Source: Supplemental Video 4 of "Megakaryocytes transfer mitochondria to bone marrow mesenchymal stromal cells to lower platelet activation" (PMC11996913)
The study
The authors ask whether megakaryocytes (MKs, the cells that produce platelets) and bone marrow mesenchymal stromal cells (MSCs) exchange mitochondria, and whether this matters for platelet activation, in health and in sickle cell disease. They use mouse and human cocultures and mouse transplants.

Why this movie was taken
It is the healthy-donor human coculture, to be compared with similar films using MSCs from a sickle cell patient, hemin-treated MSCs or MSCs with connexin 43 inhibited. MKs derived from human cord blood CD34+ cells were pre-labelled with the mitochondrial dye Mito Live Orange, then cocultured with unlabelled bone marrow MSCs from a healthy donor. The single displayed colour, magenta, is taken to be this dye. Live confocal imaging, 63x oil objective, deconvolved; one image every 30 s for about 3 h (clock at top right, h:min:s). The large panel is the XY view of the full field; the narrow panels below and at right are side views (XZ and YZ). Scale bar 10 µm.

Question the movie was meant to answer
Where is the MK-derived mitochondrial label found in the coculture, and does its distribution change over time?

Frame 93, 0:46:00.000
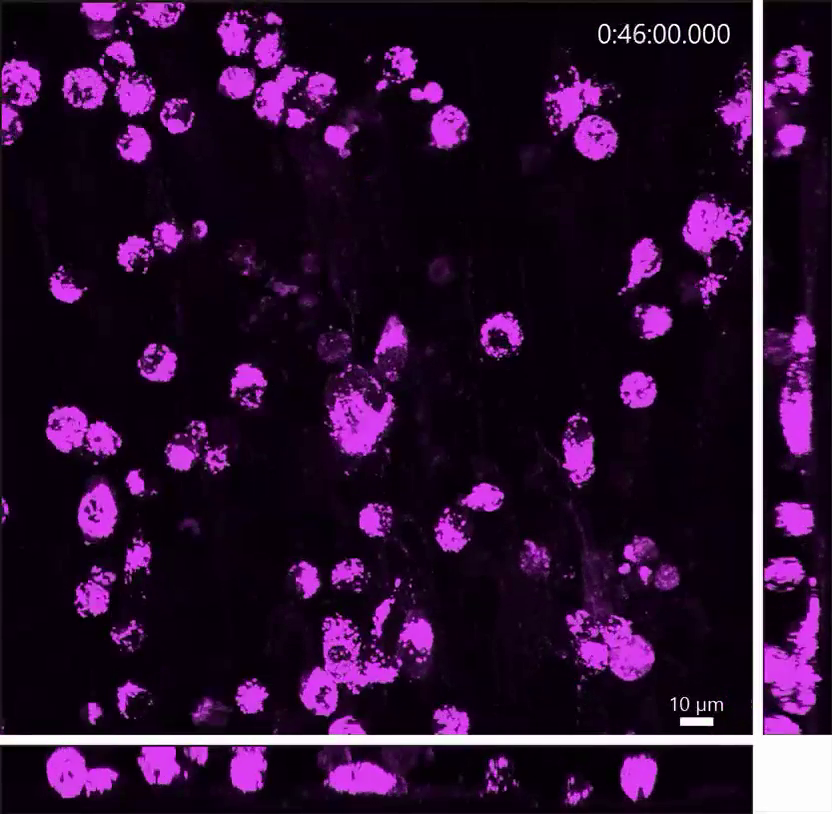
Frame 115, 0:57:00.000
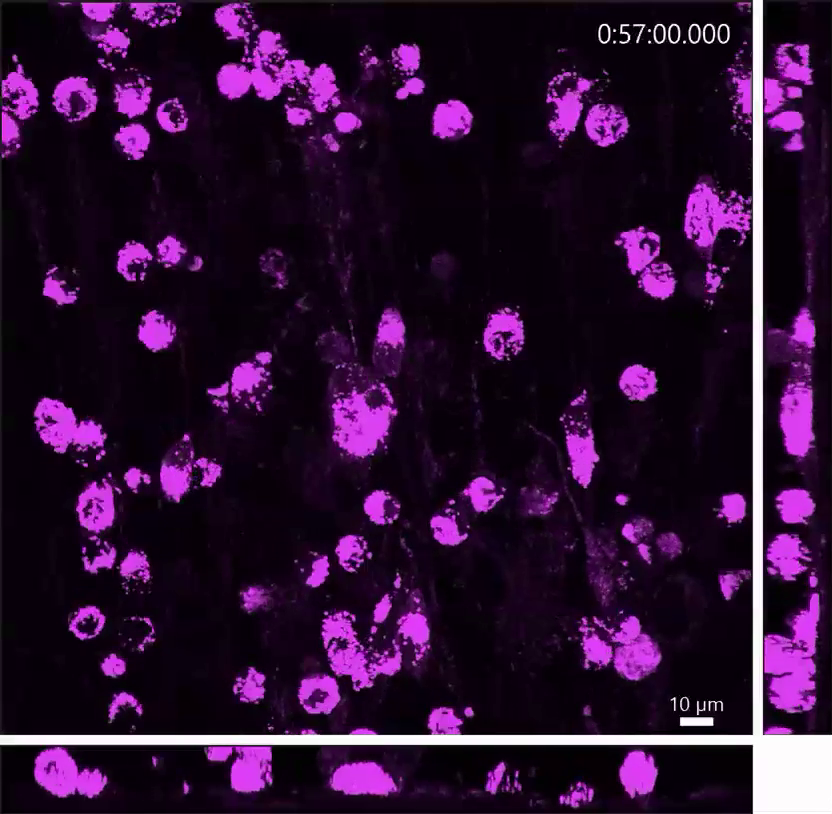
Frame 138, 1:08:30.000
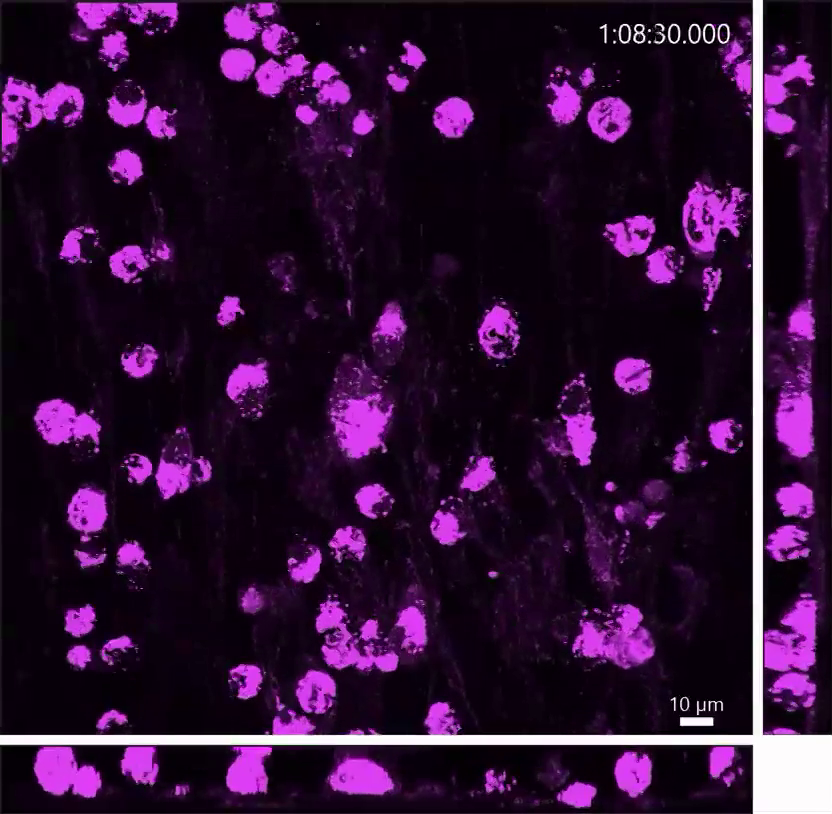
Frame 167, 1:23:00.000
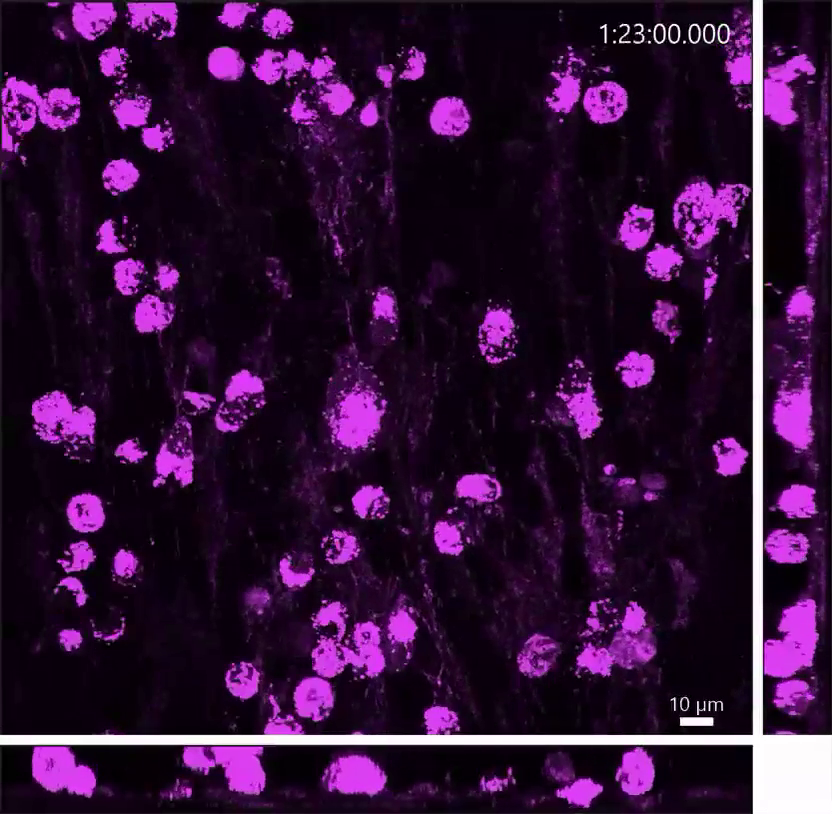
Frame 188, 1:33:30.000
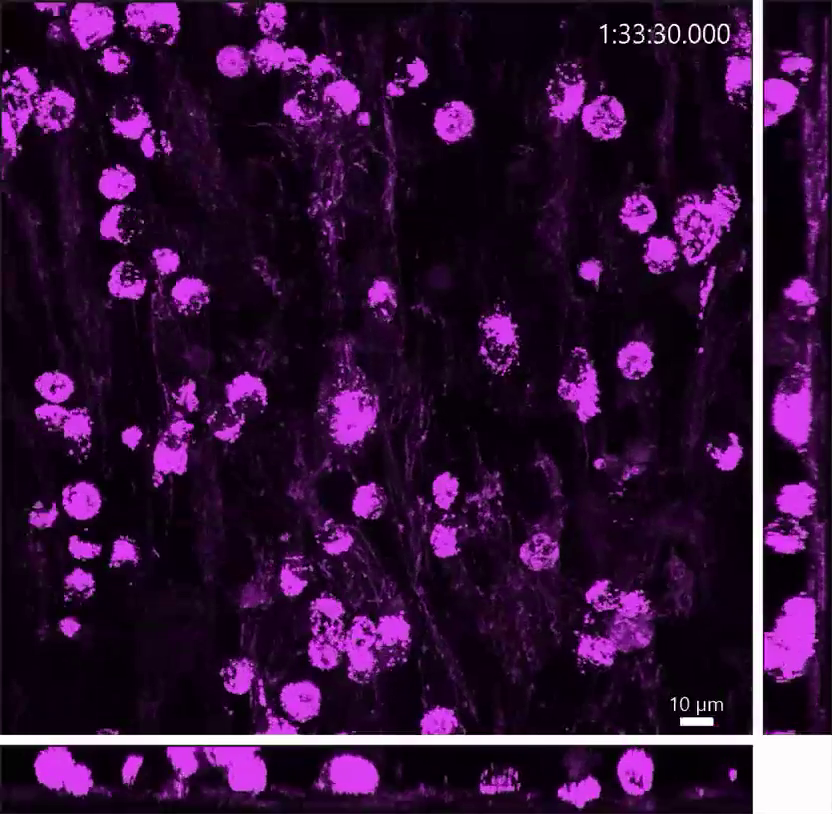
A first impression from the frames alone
Many stromal cells gain label together as whole mitochondria-like networks, near and far from donors. Seen: the stromal layer is dark at the start. Faint strands become convincing between about 0:46 and 1:08 in several places at once and resolve into branched networks by about 2:11. Areas away from visible donors rise along with areas beside them, and no granule is seen crossing. Known: discrete organelle delivery would be expected to give a few bright foreign organelles near contacts, while mobile dye stains resident mitochondria throughout a cell. Inference: a distributed source (leaked dye, small vesicles) fits at least as well as contact delivery. Many earlier contacts, followed by fusion and spread through stromal cell junctions, could also produce it.

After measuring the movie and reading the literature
Leaked dye may light recipient cells' own mitochondria
In 3 of 3 independent films, unlabelled bone-marrow stromal cells gain label as networks across the field, and in 3 hand-picked cells a soft glow mostly came before or gave way to sharp networks, which fits dye escaping from the platelet-making cells, but no film tests escaped dye directly.

Megakaryocytes loaded with a mitochondrial dye are placed on unlabelled stromal cells. Does label reaching the stroma ride in megakaryocyte mitochondria, or has dye escaped? No film here tests free dye, so the answer is inference.

The first reader's observation holds in outline. The stroma is dark for about 30 minutes, then 221 of 229 measurable tiles brighten as a thin sheet at fixed depth. Networks across the field recur in 3 of 3 independent recordings. Two corrections follow. Onset is weakly ordered by distance: 52 minutes near donors, 77 far away, rho 0.39, surviving a wider mask. Final brightness hardly depends on early donor distance (rho -0.03 to -0.15), although pixels close to donors do end brighter. A simulated local deposit reproduces the onset ordering only if label spreads about 27 µm, which long stromal cells could provide. The main movie alone therefore does not identify the carrier. Its round puncta outnumber strands at 10 of 10 sampled times, increasingly so at earlier times from frame 93, which leans towards delivery unless compression explains it.

The sharper films lean the other way. In six cytoplasmic boxes from three cells chosen by eye, filaments brightened in 6 of 6, a smooth glow rose first or alongside in 5 of 6, and the level between filaments later fell in 5 of 6; four showed both. Both ends of one cell filled in parallel. Dye entering cytoplasm and then concentrating in resident mitochondria predicts this. Exceptions: one box never showed rising haze, another kept it, and one cell was hazier on the donor side. I put mobile dye at about 70% as main source, by medium or contact. True transfer underneath is not excluded.

The paper reads these films as mitochondrial uptake and counts filaments in Supplemental Figure 8. Its mouse genetic-label evidence is untouched here. In its Supplemental Figure 1, megakaryocytes cultured alone lose about three quarters of another mitochondrial dye, while stromal cells gain about a thousandfold, against a few-fold for the genetic label. That is supportive, on different scales.

Dye moving without mitochondria is already published in neurons (the nearest case) and in cell lines and red cells. Only the cell pair, the dye and the haze sequence are new.

Separately, the hemin and Gap19 films as supplied are crops of one recording, matching frame for frame at 7 of 7 times. A file mix-up would suffice; they cannot count as two conditions.

Decisive tests: conditioned medium alone, imaging without megakaryocytes, and a donor-encoded matrix protein beside the dye.

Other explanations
R1. MK mitochondria delivered at contacts, then spread or fused, as the main source: ~0.17. For: onset ordering, puncta-rich early phase, near-side gradient, genetic mouse transfer. A 27 µm spread reproduces the onset ordering, and stromal cells are long, so the main movie alone does not exclude it. Against: haze before networks in 4 of 6 boxes, parallel filling of both cell ends, whole-field coverage. Real transfer beneath dye is not excluded.
R2. Contact-dependent dye exchange rather than medium: a subdivision of the favoured account, not separable here. Onset ordering and a check favour it.
R3. Small vesicles carrying dye or mitochondria: ~0.08; the round puncta would fit.
R4. Stromal autofluorescence, phototoxic change or display scaling: ~0.04; no MK-free film. The 5th percentile of the main field only moves 7 to 9-10, so not a global gain change.
R5. Focus drift: ~0.01; the layer brightens at fixed depth.

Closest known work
Nearest: PMC13030966 (passages opened): MitoTracker and TMRM move from astrocytes to neurons within minutes and mark the neurons' own mitochondria, while GFP-tagged mitochondria do not; conditioned medium suffices. Same: live dye filling of recipient networks. Differs: neural cells, other dyes, a two-label proof that is missing here.
PMC10917768 (passages opened): dyes transfer far more than mito-GFP, even from red cells without mitochondria; contact dependent, and washes ruled out leakage through medium there.
PMC12209926 (passages opened): no donor mtDNA in human MSCs after leukocyte coculture; not MKs.
PMC11996913 (source, passages opened): reads these films as mitochondrial transfer.
Left as new: only the cell pair, the dye, and a haze-then-network sequence in a few cells. Six searches found no paper on Mito Live Orange leakage or MK-to-MSC dye transfer.

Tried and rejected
Focus drift, repeated frames and global gain. Donor halo as the only cause of near-donor onset: survives an 8 µm mask. 'No distance dependence': rejected. 'Near and far ends of the Video 6 cell keep pace': kept for filaments only; the haze is clearly higher near the donor. Haze falling as networks form: not seen in the main movie or in the Video 6 near box. Puncta-before-network in the main movie: trend present, undecided. Amplitude comparison between conditions: display scales unknown. A check returned nothing and was rerun as a check. First Video 6/7 fit at equal scale gave r 0.55-0.85; scale-fitted registration settled it. Not done: per-cell segmentation, contact histories, an unbiased sample of cells.

